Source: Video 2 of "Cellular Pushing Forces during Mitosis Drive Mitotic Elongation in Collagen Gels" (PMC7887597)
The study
The authors embed single MDA-MB-231 human breast cancer cells in 3D type I collagen gels, film them through mitosis by confocal microscopy together with the surrounding fibres, and ask how a cell confined by matrix finds room to elongate along its division axis.

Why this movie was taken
It is a close-up of individual collagen fibres near dividing cells in the low-density gel (1 mg/mL), where fibres are long and distinct. In this part of the study cells were synchronised at prometaphase (thymidine, then STLC), released and encapsulated, so they divided before spreading. White/grey is confocal reflectance of collagen; green is GFP-alpha-tubulin (microtubules). The cells also carry RFP-histone (red), which may not appear in these crops. Two panels side by side show two fibre regions, numbered 1 and 2; whether both border the same cell is not stated. Yellow arrows are added by the authors to mark an event. Scale bar 10 µm. Frame interval is not stated and no clock is printed; many frames are repeats (about 15 distinct of 54).

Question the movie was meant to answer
What, if anything, happens to individual collagen fibres near a cell while it divides?

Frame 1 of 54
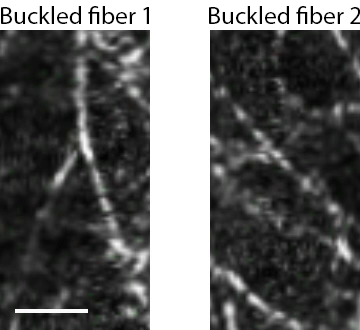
The system is a network of type I collagen fibres with a dividing breast cancer cell embedded in it. Each fibre is a slender bundle of fibrils, tied to its neighbours at branches and entanglements. From other work, collagen bears load in tension but buckles under compression (PMC6868165), so a fibre's shape can report the local force: straightening suggests tension, and bowing suggests its ends are being pushed together. A mitotic cell rounds up under cortical actomyosin tension, then lengthens in anaphase as the spindle elongates and the contractile ring narrows the equator. In a gel, that lengthening must displace matrix, and the movie asks how single fibres take up the load.

At this moment the fibres look largely unbuckled, despite the authors' panel titles. Fibre 1 has only a gentle bend where a side branch meets it, and that junction probably acts as a mechanical anchor. Fibre 2 crosses its region nearly straight; its beaded look may reflect dips out of the confocal plane rather than breaks. No cell outline or clear GFP-tubulin structure lies inside either crop, but both fibres can be recognised in the companion whole-cell movie (Video 1). They border the same cell, already in anaphase: fibre 1 runs off one pole, fibre 2 off the shoulder of the other. On Video 1's scale that cell is about 15 µm long and fibre 1 about 11 µm. The bar printed here makes the same distances 2.7 times larger, which would give an implausible 40 µm cell, so I use Video 1's scale throughout. This frame serves as the reference shape.

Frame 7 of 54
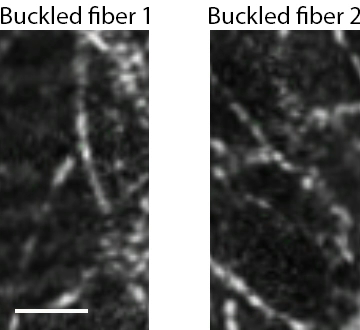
The collagen network has shifted relative to the optical section, but neither fibre clearly buckles yet. Fibre 1 keeps its course around the side branch, with the bend in almost the same place, so little sideways force seems to have reached that stretch. Its far end, which ran into a dense tangle of fibres, is no longer visible, its opposite end has dimmed, and another fibre segment has appeared beyond the branch. The simplest reading is that parts of the network tilted or moved through the focal plane, by matrix displacement or focus drift; lost reflectance alone does not show that collagen was cut or degraded.

Fibre 2 is slightly less straight, with a small wiggle toward its lower end while its middle stays put. This could be early, local compression, but new segments also come into view around it, so a changed section could produce the same shape. In Video 1, the same anaphase cell has lengthened only slightly at this moment, to about 15 µm, so little push on either fibre is expected yet.

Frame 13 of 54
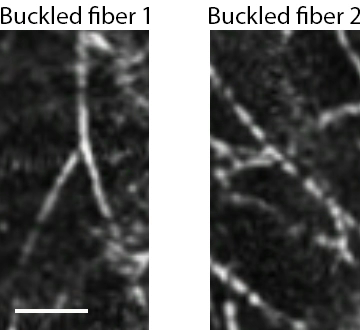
The collagen network is intact and neither fibre has buckled yet. Fibre 1 is again continuous through its upper part, and its side branch, which showed only as fragments before, now runs unbroken from close to the junction for about 4 µm before fading. Both arms are nearly straight and the junction has hardly moved, so there is no sign that the fibre's ends are being pushed together. The return of reflectance along the same paths argues against collagen cleavage and supports the earlier reading that fibres had tilted or drifted out of the optical section. The segment that had appeared beyond the branch has largely faded again, which fits the same explanation.

Fibre 2 also follows a nearly straight line through its middle. Its lower end now looks like a fork, with one strand continuing onward and another turning down, so the earlier wiggle was probably this branch seen in part, not early compression. In Video 1 the cell is now close to 16 µm long with no furrow, so the lengthening so far has barely loaded these fibres.

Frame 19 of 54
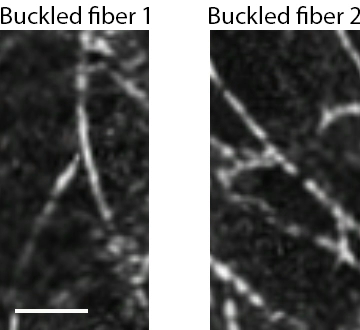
The network next to fibre 1 has begun to move away from the cell, although neither fibre is clearly bent by compression. Fibre 1's side branch point and the short stub near its upper end have both shifted about 0.2 to 0.3 µm along the fibre in the same direction. Two features moving together mean the fibre is being carried lengthwise rather than shortened, which is what a slow push from the cell side would do while the far network still gives way. Fibre 1 also turns in a smooth, shallow arc past the branch, though that change is too small to separate from a different optical section. The side branch tapers to a tip beside the fibre with a thin gap, but it travels with the fibre, so a physical link remains likely. In Video 1 the same cell has lengthened to about 16.4 µm, which fits a gentle push.

Fibre 2 stays straight and moves much less, and its upper stretch now reflects almost continuously, supporting the view that its beading was optical. A thin, wavy strand can now be traced, with gaps, toward the fork at its lower end. It probably links neighbouring fibres, and its waviness suggests slack, although it was already curved where visible before.

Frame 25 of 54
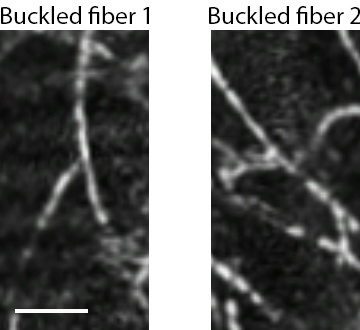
The cell-side push continues to carry fibre 1 bodily, still without clear buckling. Its branch point and its upper stub move another 0.2 µm or so away from the cell, together as before, so the fibre's upper arm hardly shortens. Its lower arm has also swung about 0.3 µm toward the side branch. A single shift of this size could come from a changed section, but two successive shifts in the same direction point to real displacement. In Video 1 the cell has reached about 17 µm in length.

Fibre 1 now reflects almost continuously from its upper end to the branch point. The side branch again meets it and is slightly bowed close to it, while its far part has faded. Mild compression could bow it, but so could imaging a different depth of a fibre that was already curved.

Fibre 2 keeps its straight course and its fork, so its ends are probably not being pushed together enough to bend it. A neighbouring fibre now shows as a smooth hook, but part of that curve was visible before, so it need not be a new response to the cell.

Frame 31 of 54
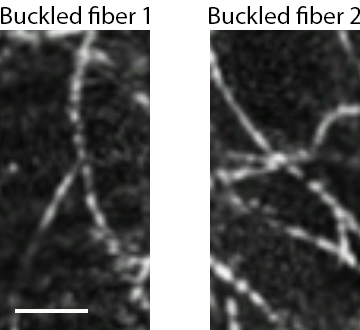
Fibre 1 now gives the first credible sign of end-on compression, while still being pushed along. Its upper arm bows sideways by about 0.25 µm more than before, and its stub moves about 0.3 µm away from the cell. The branch point moves almost as far, so most of the push still travels through the fibre and only a little goes into bending. A reflective edge also appears at its upper end. In Video 1 this edge is continuous with the outline of the dividing cell, so it is the pole's margin entering the field rather than a patch of dense matrix. The cell is about 18 µm long there and its equator has begun to narrow, so the load probably comes from its elongation. The fibre has also become beaded, so tilt or a new section could explain part of the shape change.

Fibre 2's upper arm, straight before, is now gently curved, and its bright crossing point lies about 0.25 to 0.4 µm further along the fibre, while the fork hardly moves. Strands now converge at this crossing, one reaching toward the hooked neighbour, so linked fibres probably share the load. Whether the curvature grows or reverses will test this.

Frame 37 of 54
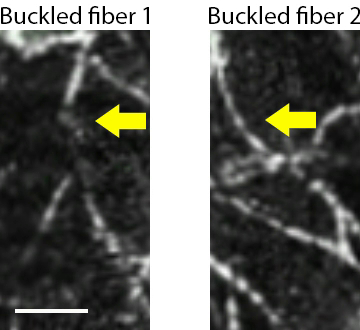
Both fibres are now buckling, and the authors' arrows mark this as the onset. The likely cause is the dividing cell pushing outward on their upper ends. Fibre 1's gentle bow has sharpened into a kink: the bend has moved sideways by a further 0.5 µm. Its upper stub advances another 0.3 µm, but the side branch, which until now had moved away from the cell with the fibre, has almost stopped. The fibre is therefore being shortened between an advancing end and a network that no longer gives way, and it folds. Fibre 2's upper arm bows about 0.3 µm more, although its crossing point nearly stays put. Pulling would tend to straighten the fibres.

The reflective cell margin at fibre 1's upper end has advanced roughly 0.5 µm, with faint GFP-tubulin signal behind it marking cytoplasm. At fibre 2's upper end a bright margin appears, but tubulin signal there is not clearly above background. In Video 1 the cell is about 19 µm long with a shallow furrow, so cytokinesis has begun and polar elongation is the natural source of the push. Fibre 1 fades beyond its kink, probably because it has bent out of plane, though breakage cannot be excluded.

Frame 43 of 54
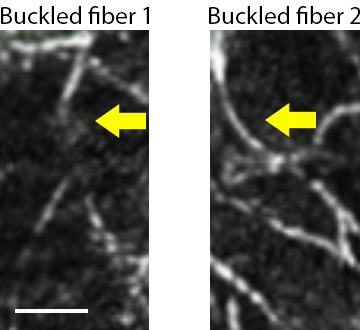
Both fibres hold and slightly deepen their buckles, so the compressive load probably persists. Fibre 2's upper arm rounds into a smoother arc, bowing about 0.15 µm further. The bright cell margin at its upper end reaches roughly 0.5 µm farther along the fibre, while the crossing point stays put. This again fits a displaced end pushing against a nearly fixed one.

Fibre 1 changes less. Its kink moves only 0.1 to 0.2 µm farther the same way, and the side branch shifts slightly too, so some of this may be local network movement. The cell margin at its upper end flattens with little further advance, with faint GFP-tubulin signal just behind it. In Video 1 the cell lengthens only about 0.5 µm over this step, to 19.4 µm, and its furrow deepens slightly, which fits the small change in the fibres. The fibre's middle is still faint, so breakage is unresolved.

A long fibre below fibre 2's crossing, nearly straight before, now looks gapped and wavier. Load may be spreading through the network, but a different section could also explain it.

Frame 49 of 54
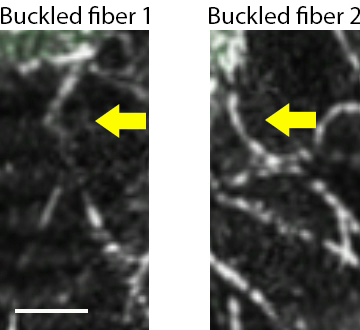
The cell body has now pushed into fibre 1's region, and the fibre absorbs the push by folding further. GFP-tubulin marks cytoplasm behind the reflective cell margin, which has advanced about 0.6 µm. The kink has moved about 0.7 µm sideways and a little away from the cell, while the side branch shifts only about 0.2 µm. This resumed advance supports compression between a moving cell edge and a more stationary network. A faint strand can be followed from the kink toward the lower arm, so out-of-plane bending looks more likely than breakage.

At fibre 2's upper end, tubulin-positive cytoplasm is now clearly visible for the first time, reaching about 1.3 µm into the region. The fibre's upper part has shifted with it and now stands steeper, but the crossing moves only about 0.2 µm. The bow persists without clearly deepening, so its end has probably been displaced sideways as well as pushed lengthwise.

Both advances come from the same cell. In Video 1 it makes its largest single jump in length here, from 19.4 to 21.5 µm, as the furrow cuts deep between two daughters. The push is therefore cytokinetic elongation at both poles, although the division machinery lies outside these crops.

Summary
Collagen fibres resist stretch but bend easily under end-on compression, so their shapes report how a cell loads its matrix. No clock is shown, so frame numbers give order only. Both fibres can be identified in the whole-cell movie (Video 1). They border opposite ends of one cell, already in anaphase at frame 1. Distances use Video 1's scale, because the bar printed here would make them 2.7 times larger and the cell 40 µm long. To frame 13 both fibres kept their courses. From frames 13 to 31 fibre 1's upper stub and its branch point moved away from the cell together, by about 0.75 µm, so the fibre was carried along with little shortening. By frame 31 both upper arms had begun to bow. By frame 37 the side branch had almost stopped, fibre 1 had kinked and fibre 2 had become an arc as the reflective cell margin reached them. Both bends held or deepened slightly at frame 43. By frame 49 tubulin-positive cytoplasm had pushed into both regions, and fibre 1's kink lay about 1.7 µm from its original line. Fibre 2's fork moved little. The fibres thus first yielded, then folded between an advancing cell edge and a more stationary network. Neither clearly broke, and neither recovered before the movie ended.

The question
Individual fibres are pushed outward and then buckle as the cell divides. The movie shows this for two fibres: compare frames 1–25, nearly straight, with frames 37–49, kinked or arched; frame 31 is the transition. The crops alone do not show the spindle, chromosomes or furrow. Matching them to Video 1 supplies the stage: the cell lengthens from about 15 to 21.5 µm over the same frames, buckling begins as the furrow appears, and the largest jump in length accompanies the deep furrow at frame 49. Outward pushing during division is therefore well supported. Still open are how common buckling is, since two fibres of one cell were selected, whether elongation requires it, and whether spindle or contractile ring supplies the force.

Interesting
1. Fibre 1 moves before it folds. Its branch point yields with the push until frame 31, then nearly stops, and the kink forms. Slack in the network may be used up first, so buckling marks the point where the far end resists. The order is fairly certain, the cause a guess. Tracking many fibres in gels with and without added crosslinking would test it: crosslinked networks should buckle earlier.

2. Fibre 1 kinks about 2.5–3 µm on the cell side of its branch point, whereas fibre 2 bends smoothly between the cell and its crossing. The kink may mark a weak site or an unseen crosslink. The shape difference is fairly certain, its cause uncertain because depth is unseen. Three-dimensional imaging with labelled collagen, compared with microneedle compression, would test this.

3. In Video 1 the chromosome sets stay about 8.7 µm apart from frame 7's moment onward, while the cell lengthens by about 6 µm more and the fibres buckle. The late push may therefore come from ring constriction driving cytoplasm poleward, or from microtubules elongating beyond the chromosomes. Confidence is moderate for the timing, which rests on one optical section, and low for the cause. A spindle-pole marker, with the ring or the midzone disrupted separately, would distinguish them.

